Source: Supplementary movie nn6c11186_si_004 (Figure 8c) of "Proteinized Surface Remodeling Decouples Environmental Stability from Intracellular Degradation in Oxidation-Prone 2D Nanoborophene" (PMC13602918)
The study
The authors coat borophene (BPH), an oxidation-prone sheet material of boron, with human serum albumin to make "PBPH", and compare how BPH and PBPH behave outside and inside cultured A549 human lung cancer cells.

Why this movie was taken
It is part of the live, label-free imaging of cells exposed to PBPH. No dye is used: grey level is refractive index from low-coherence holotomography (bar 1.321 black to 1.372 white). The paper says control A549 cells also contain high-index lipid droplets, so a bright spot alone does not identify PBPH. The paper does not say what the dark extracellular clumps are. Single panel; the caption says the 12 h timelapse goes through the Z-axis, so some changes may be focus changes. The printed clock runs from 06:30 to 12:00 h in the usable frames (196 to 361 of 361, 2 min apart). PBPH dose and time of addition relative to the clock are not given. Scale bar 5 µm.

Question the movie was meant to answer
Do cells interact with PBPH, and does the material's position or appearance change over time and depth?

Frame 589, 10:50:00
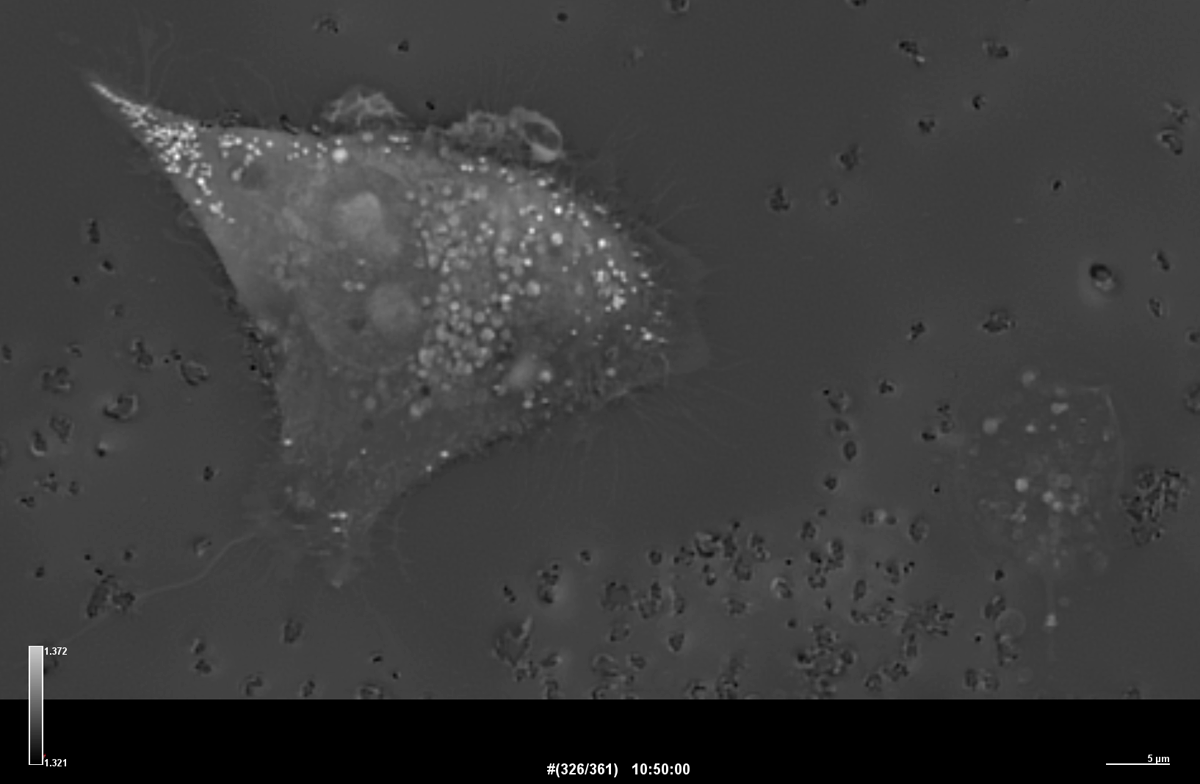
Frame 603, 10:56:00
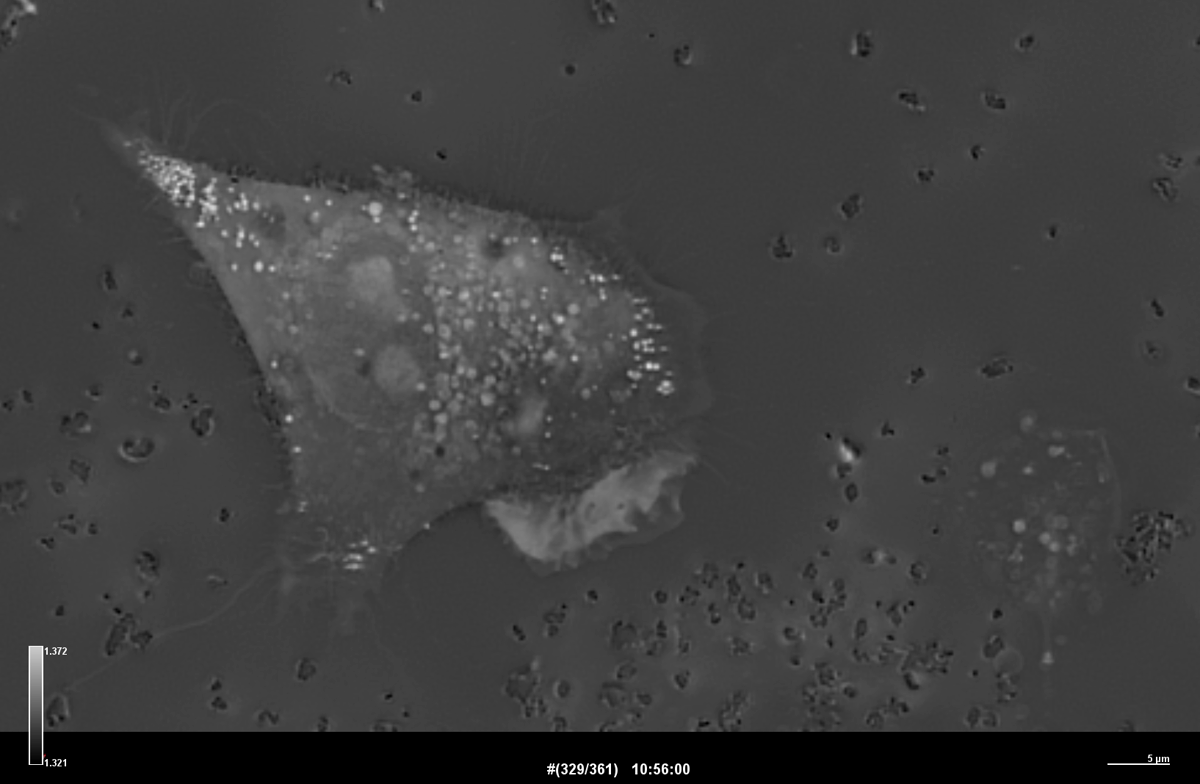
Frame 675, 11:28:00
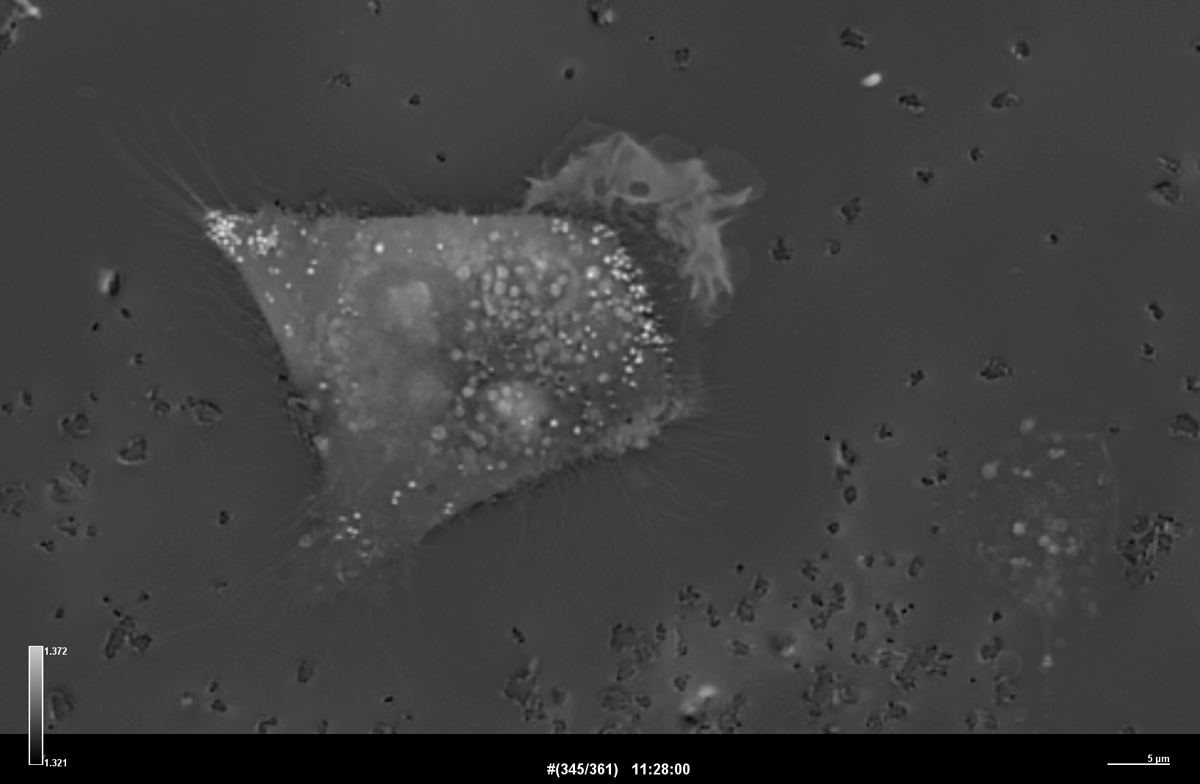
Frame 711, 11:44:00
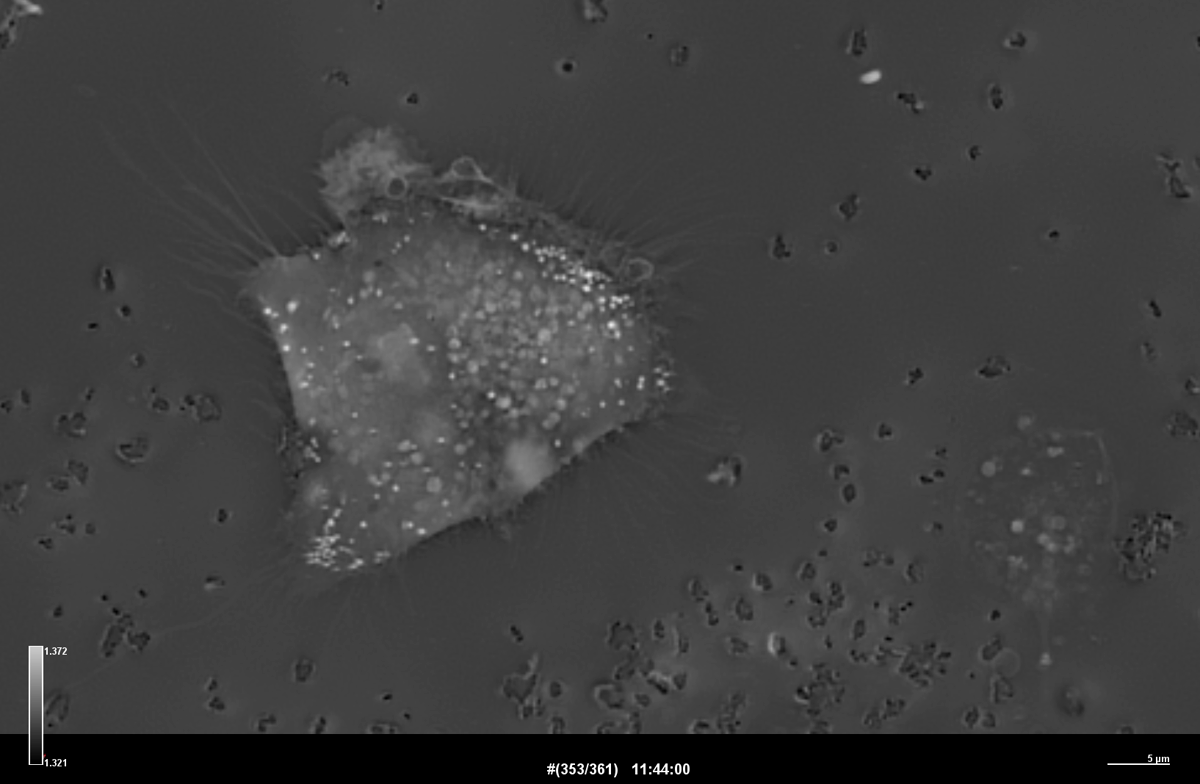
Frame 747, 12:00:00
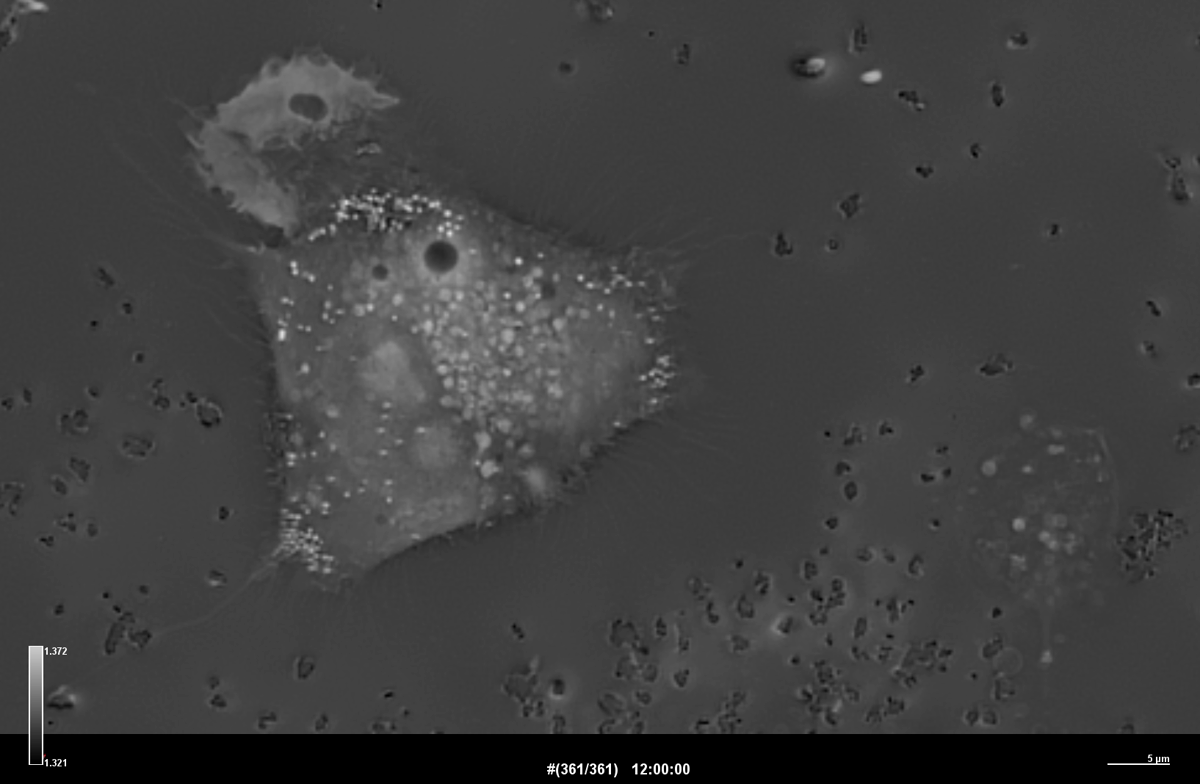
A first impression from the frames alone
A thin-rimmed ring at the margin is followed by an internal vacuole of similar size. Seen: a closed-looking ring about 3 µm wide with a dense thin rim stands at the margin at 11:46-11:50. It is gone by 11:52, when a round low-index vacuole of similar size lies about 3 µm inside, persisting to 12:00. Established: macropinosomes form when ruffles close round fluid and then move inward. Inference: this is a compact label-free view of a macropinosome entering, and at 12:00 the vacuole's centre looks at least as dark as the medium outside. That darkness may mean watery content or a reconstruction halo. Sealing was not seen.

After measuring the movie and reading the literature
A fluid bubble at the edge enters a cell
In one cultured lung cancer cell, a round fluid-filled bubble about 3 micrometres wide was seen at the cell edge at three time points over four minutes, and at the next time point a vacuole of about the same size was inside; the crossing itself, and when the bubble sealed, were not seen.

What is untested comes first: no frame shows the crossing or the sealing, there is no dextran, inhibitor, raw stack or untreated-cell movie, and everything below concerns one cell.

The observation is real. At 11:46, 11:48 and 11:50 a closed-looking sphere 2.9-3.1 µm across, with a thin rim and a medium-like lumen, stands at the cell edge. At 11:52 it is gone and a round dark vacuole of 2.9 µm is centred 3.4 µm further in, persisting to 12:00. Frames are repeated within each clock time, so this is eight time points. Stage drift is a few pixels and background steady.

Are they the same object? Probably (0.85, one event). The later site had no hole beforehand in this plane, although its darkest pixels dipped at 11:50. si_005, a depth rendering of the same cell, shows a see-through ring, no hole at the later site, and then one walled hole. Sizes agree by edge fit, but a fixed-threshold measure shrinks the vacuole from 2.28 to 1.70 µm against 2.44-2.49 µm for the ring, probably because the surroundings are brighter.

Uptake of fluid by macropinocytosis is therefore supported, but 'a ruffle closing' may not be what the ring shows. The lobe already contained vacuoles, one of about 2.6 µm at 11:40. Against continuity, the lobe then crumpled into loops, the measured one 1.45 µm at 11:44. Two earlier events have the same order. At 10:22 a 2 µm lobe vacuole becomes an irregular walled ring on the bare margin and then a 2.0 µm inner vacuole. At 10:46-10:58 a 2.8-3.0 µm lobe vacuole is exposed and flattened, but the inner vacuole that follows measures only 1.4-1.6 µm. So the order holds in 3 of 3 events picked for having a ring, and is well followed in 1. I put a preformed vacuole laid bare at about 0.5 and late closure at about 0.4.

The dark lumen is not evidence for special content: the same object reads nearer to medium outside and darker once in bright cytoplasm, and the nominal deficit exceeds what water would give.

The paper titles si_005 'scavenge and macropinocytosis' but no passage read describes the ring; main figure images were not supplied. Round macropinosomes detaching from ruffles are known, as is medium-like vacuole index. Three other movies, sampled coarsely, showed nothing comparable. No link to PBPH can be claimed. This is a clear label-free example of a known process.

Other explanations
1. A ruffle cup closing de novo at 11:44-11:46 (the first reader's reading): about 0.4. For: irregular loops at 11:44 and the 1.45 µm loop breaking continuity with the lobe vacuole. Against: prior lobe vacuoles and the clearer 10:22 event. 
2. Ring and vacuole unrelated, the ring bursting and another vacuole appearing: about 0.1. For: 2-min gap, disagreeing threshold sizes. Against: no hole at the site beforehand in plane or depth rendering. 
3. Outward bleb or shed vesicle later resorbed: about 0.05. The lumen is medium-like (55-59), unlike cytoplasm (about 90-110). 
4. Content different from medium: cannot be measured. The object reads 55-59 outside and 48-54 inside, lobe vacuoles 57-72. The nominal deficit of 0.002-0.004 exceeds what pure water would give (about 0.001-0.002, established knowledge), so undershoot of the reconstruction is the likeliest source of most of it (inference). 
5. Focus or splice artefact: rejected; clumps shift only 2-7 px and background is constant.

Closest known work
Nearest opened: PMC8355319 (Quinn 2021, passages), light-sheet of macrophages: several macropinosomes form in one ruffle, become spherical before detaching and moving independently; with PI3K blocked even fully spherical forms collapse back. Same: round form at the ruffle, then inward movement. Left as new: only the label-free view in an A549 cell and the bare, medium-surrounded ring after lobe collapse (n = 1 clean). 
PMC10669708 (opened at passages): Tomocube tomography finds vacuole index comparable to medium (1.333-1.340) in engulfing MCF7 cells. Same: medium-like vacuole; differs: no formation seen, engulfment vacuoles. 
Not opened, abstracts only: PMC8203412 (cups close after Rac1 is switched off), PMC8590015 and PMC4179697 (canonical formation and inward passage), checks.

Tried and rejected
First automatic radial-threshold run failed on an unbounded profile. The rerun gives diameters that depend on surroundings; it was kept for rough lobe sizes and its disagreement with the edge fit is reported. Index difference as a measure of content was rejected because of undershoot. The apparent diameter loss after 11:52 was not interpreted. A vacuole at another depth was looked for in si_005 and not found, though a rendering is not the raw stack. Green in si_005 was rejected as a cargo marker.

